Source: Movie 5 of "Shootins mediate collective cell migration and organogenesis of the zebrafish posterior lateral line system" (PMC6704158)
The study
The authors make zebrafish carrying CRISPR/Cas9 mutations in shootin1, shootin3 or both, and examine the posterior lateral line primordium (PLLP), a cell group that forms behind the ear vesicle and normally travels along the trunk toward the tail. Shootin1 was known from neurons as a protein linking moving actin filaments to adhesions.

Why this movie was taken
It is the shootin1-/- single mutant in a set that also includes a wild-type control, a shootin3 mutant and a double mutant. The shootin1 allele has an 8-bp deletion giving a premature stop codon. The live embryo carries SAIGFF213A;UAS:GFP, which makes GFP (green) in the PLLP; other green structures are also visible, which the paper does not name. Single panel, one colour. Images every 20 min, from about 32 to 38 h post-fertilization; many file frames are repeats. No clock or scale bar is visible in the frames supplied.

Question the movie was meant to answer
How does the PLLP behave over these hours in an embryo lacking shootin1, and does its position change, and how fast?

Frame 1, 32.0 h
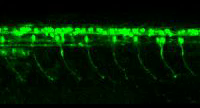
The posterior lateral line primordium is entering this stretch of trunk. It shows as a blurred, GFP-labelled cluster in the flank, just below the level of the spinal cord, and its leading end has almost reached the second motor axon in view. The skin and muscle ahead of it contain no comparable cluster, and the rear of the primordium lies outside the field.

In wild-type fish, roughly a hundred cohesive cells migrate tailward along a stripe of the chemokine Cxcl12a. Cxcr4b in the leading cells and the scavenging receptor Cxcr7b at the rear keep the group directed, while trailing cells form rosettes that are deposited as neuromasts. Movement also needs traction. In neurons, shootin1 acts as a clutch coupling actin retrograde flow to adhesions, so this mutant tests whether primordium cells need that coupling, or whether shootin3 or other linkers suffice.

The other GFP-positive cells are probably spinal neurons. The brightest form a dense dorsal row, and the ventral, segmentally spaced somata send axons into the flank, as primary motor neurons do. With about one axon per body segment, they offer a ruler for progress. A mutant primordium has clearly assembled, but one frame cannot show whether it is moving.

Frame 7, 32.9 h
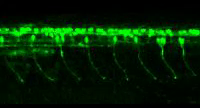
The shootin1-mutant primordium is migrating tailward, so losing this protein does not stop the group from moving. Its leading end has crossed the second motor axon and now lies just short of the third, an advance of nearly one body segment. The motor axons and spinal somata hold their positions, so the embryo itself has not drifted. The front gained similar ground in two successive steps and is unchanged across the last frames, which are probably repeats of one image rather than a pause. If the steps were 20 min apart, and segments are roughly 50-60 µm long, the speed is about 70-80 µm/h, within the usual wild-type range.

The cells advance as one elongated band, with brighter clumps that may be rosettes, although cell outlines are not resolved. Chemokine guidance and traction therefore seem to be working, perhaps because shootin3 or another actin-adhesion linker substitutes. This movie alone cannot exclude a modest slowing.

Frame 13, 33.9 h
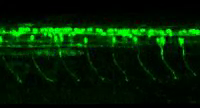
The shootin1-mutant primordium keeps migrating tailward without a visible stall. Its front has passed the third motor axon and nearly reached the fourth, slightly more than one segment in about an hour. The axons barely shift, and slightly the other way, so the cells are truly crossing the flank. Two similar advances precede a somewhat smaller one, too little evidence for slowing. With the same assumed segment length, three 20-min steps give roughly 55-70 µm/h, a little below the 70-80 of the previous interval, a difference that a blurred edge could produce.

The brighter body of the band has moved along with its front, leaving only faint signal near the first axon. The group is therefore translocating, not merely stretching forward, so follower cells probably still generate traction or stay coupled to the leaders. The faint signal could be trailing or newly deposited cells; no distinct neuromast is resolved. The band holds its level along the flank, consistent with intact chemokine guidance.

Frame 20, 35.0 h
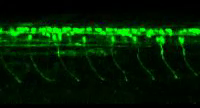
The shootin1-mutant primordium keeps migrating at a nearly constant pace. Its front passes the fourth motor axon and reaches about the fifth, roughly 1.1 segments in three broadly similar advances, or about an hour at one image every 20 min. Since the start it has covered about 3.2 segments in eight such steps. That is about 1.2 segments per hour, or 60-70 µm/h with the same assumed segment length; the frame labels spread these steps over three hours because images are repeated. Nothing suggests that the motor weakens with time, though only the wild-type movie can rule out mild slowing.

The rear is now clear: it has moved from just beyond the second axon to about the third, matching the front. Two brighter clumps, possibly rosettes, roughly keep their spacing as they travel, so cell-cell cohesion and follower movement probably persist without shootin1.

Faint signal still trails behind at the same level. It could be a thin chain of deposited cells or the lateral line nerve, which follows the primordium; no compact neuromast has been left in view.

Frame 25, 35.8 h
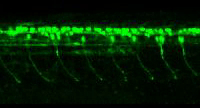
The shootin1-mutant primordium's leading cells hold their tailward pace, while its trailing cells now seem to fall behind. The front has gone from about the fifth motor axon to just short of the sixth, roughly 0.8-0.9 segment in two imaging steps. At 20 min per step that is about 1.2-1.3 segments per hour, the same as before, so traction at the front shows no sign of failing.

The rear clump, however, has covered only a little over half a segment, reaching the fourth axon, so the gap between the two clumps has widened and the spacing I described as roughly constant no longer holds. In wild-type fish, trailing cells progressively slow before they are deposited as neuromasts (PMC1847803), so this may be an early step toward deposition. Uneven follower movement, or a temporary stretch of the group, could look the same. The rear clump is still advancing and faint signal spans the gap, so separation is not established.

The trail behind it remains thin and faint, without a settled cluster.

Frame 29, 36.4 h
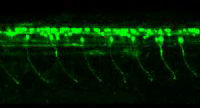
The shootin1-mutant primordium's leading group contracts as it reaches the sixth motor axon, while its rear clump keeps crawling tailward. The bright leading edge crosses the sixth axon in the first step, then stays there or pulls back slightly, a net gain of only about a quarter to a third of a segment over two imaging steps. The rear of the leading group meanwhile moves up by about two-thirds of a segment, so the group becomes shorter and deeper and its centre advances about half a segment.

The rear clump also moves about half a segment, to between the fourth and fifth axons. It has therefore not stopped, which weakens my suggestion that it was beginning to be deposited. It does not catch up either: the clump centres stay about 1.3 segments apart, and the dark space between them opens because the leading group draws away from it.

Leaders that pause while the cells just behind them keep crawling would produce this shortening. A weak patch now lies ahead of the bright edge, part-way to the seventh axon, so dim leaders may still be advancing. One short stall at a blurred edge is not evidence of failing traction, and no cluster is left behind.

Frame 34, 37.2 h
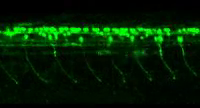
The shootin1-mutant primordium is still migrating tailward, but more slowly than before. Its bright leading group barely gains ground in the first step, then advances until it lies a little under halfway from the sixth to the seventh motor axon, a net gain of about a quarter to a third of a segment. Ahead of it, dim signal lengthens in each step and now almost touches the seventh axon. These are probably thin or out-of-focus leading cells, and counting them the front gains about 0.4 segment in two imaging steps. Either measure is below the 1.2 segments per hour seen earlier: at 20 min per step they give roughly 0.4-0.6.

The rear clump makes most of its gain in the first step and reaches about the fifth axon, about a third of a segment in all. The two clumps therefore keep similar spacing, as expected if leaders and followers remain coupled, and no cluster stays behind.

Weaker traction, altered chemokine sensing or preparation for neuromast deposition could each slow the group. The two clumps hold their brightness, but the faintness of the leaders means the true tip may lie further on. The wild-type movie is needed before blaming shootin1 loss.

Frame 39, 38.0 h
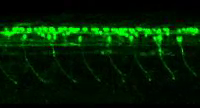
The shootin1-mutant primordium's leading cells pull ahead while its rear clump almost stops, which fits the start of neuromast deposition. Dim signal first passes the seventh motor axon, then thin streaks appear about halfway to the eighth. The leading group's rear also leaves the sixth axon, so these cells are moving forward as well as spreading out. The rear clump stays at about the fifth axon and slightly compacts, with a nearly dark gap of about a segment ahead of it. Its slowing may mark a proneuromast losing its connection to the migrating cells, though faint linking cells could be missed and one more movement could reverse this.

If the streaks are leaders, the front gains about 0.6 segment in these two steps, so the slow advance before them was not the start of an arrest. In all it has crossed about 5.8 segments. At 20 min for each of the 16 image changes that is about 1.1 segments per hour, or 55-65 µm/h; if the labelled 6 h is right, it is nearer 50-58. Shootin1 is therefore not essential for migration here; compensation by shootin3 needs the double mutant, and mild slowing the wild-type control.

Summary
The posterior lateral line primordium is a migrating epithelial collective. In wild-type fish, Cxcl12a lines its route, Cxcr4b and Cxcr7b give it direction, actin-based traction moves it, and its rear rosettes are deposited as neuromasts. In this shootin1-/- embryo, the group enters near the second motor axon in view at 32.0 h. It nears the fourth axon by 33.9 h and the sixth by 35.8 h, at a steady level along the flank. Its bright body travels with its front, so the cells translocate rather than merely stretch. At 36.4 h the bright leading group shortens just past the sixth axon, and from then on dim cells probably lead it. By 38.0 h thin streaks that are probably leaders lie beyond the seventh axon, well ahead of a small clump that has almost stopped at the fifth. That clump may be a proneuromast starting to settle, but the movie ends before this is established. Shootin1 loss therefore leaves chemokine guidance and traction working well enough for travel, though probably more slowly than in the wild-type embryo.

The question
The primordium clearly changes position, moving tailward throughout. The file holds 17 distinct images, so at 20 min each it spans about 5.3 h rather than the labelled 6 h. On that timing the front crosses about 1.2 segments per hour until 36.1 h, or 60–70 µm/h at an assumed 50–60 µm per segment. It then crosses about 0.8 segment per hour, measured to its dim tip. Over the whole movie it covers about 5.8 segments, 1.1 per hour or 55–65 µm/h (50–58 if the labels are right). In the wild-type movie, over the same number of images, the front crosses about 1.75 segments per hour, matching the published 1.7 somites per hour (PMC1847803). This mutant is slower by about a fifth to a third, depending on whether distance, with equal magnification assumed, or segments are compared. With one embryo of each genotype and no scale bar, these movies suggest but cannot prove that shootin1 loss slows migration. The double mutant's front travels about as far as this one, and the shootin3 mutant's early advance is close to wild type.

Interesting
The leading group and rear clump move apart by 35.8 h, hold about 1.3 segments between their centres until 37.2 h, then separate further as the rear clump stops. Leaders and followers may stay mechanically coupled until a rosette is released. I am moderately sure of the spacing, but not of deposition: a wild-type cluster left near its first axon stays put for hours, whereas this clump is seen nearly still only in the last three images. Membrane-labelled imaging past 38 h, with rosette tracking, would test it.

The primordium dims while the unsaturated motor axons keep their brightness, which argues against general bleaching. The wild-type primordium dims at least as much, so this is probably not an effect of shootin1 loss. Its cells may have thinned out, lowered reporter expression or moved out of focus. I am unsure which; full z-stacks with a second, constitutive nuclear label would separate these.

The anterior motor axons shift headward while the eighth barely moves, spreading the axons by about 6%; wild type spreads similarly. Trunk elongation or straightening would do this, slightly lengthening the primordium's route. I am fairly sure of the shift, less of its cause. Tracking somite boundaries at several trunk levels would distinguish growth from rotation, and speeds could then be corrected for tissue movement.

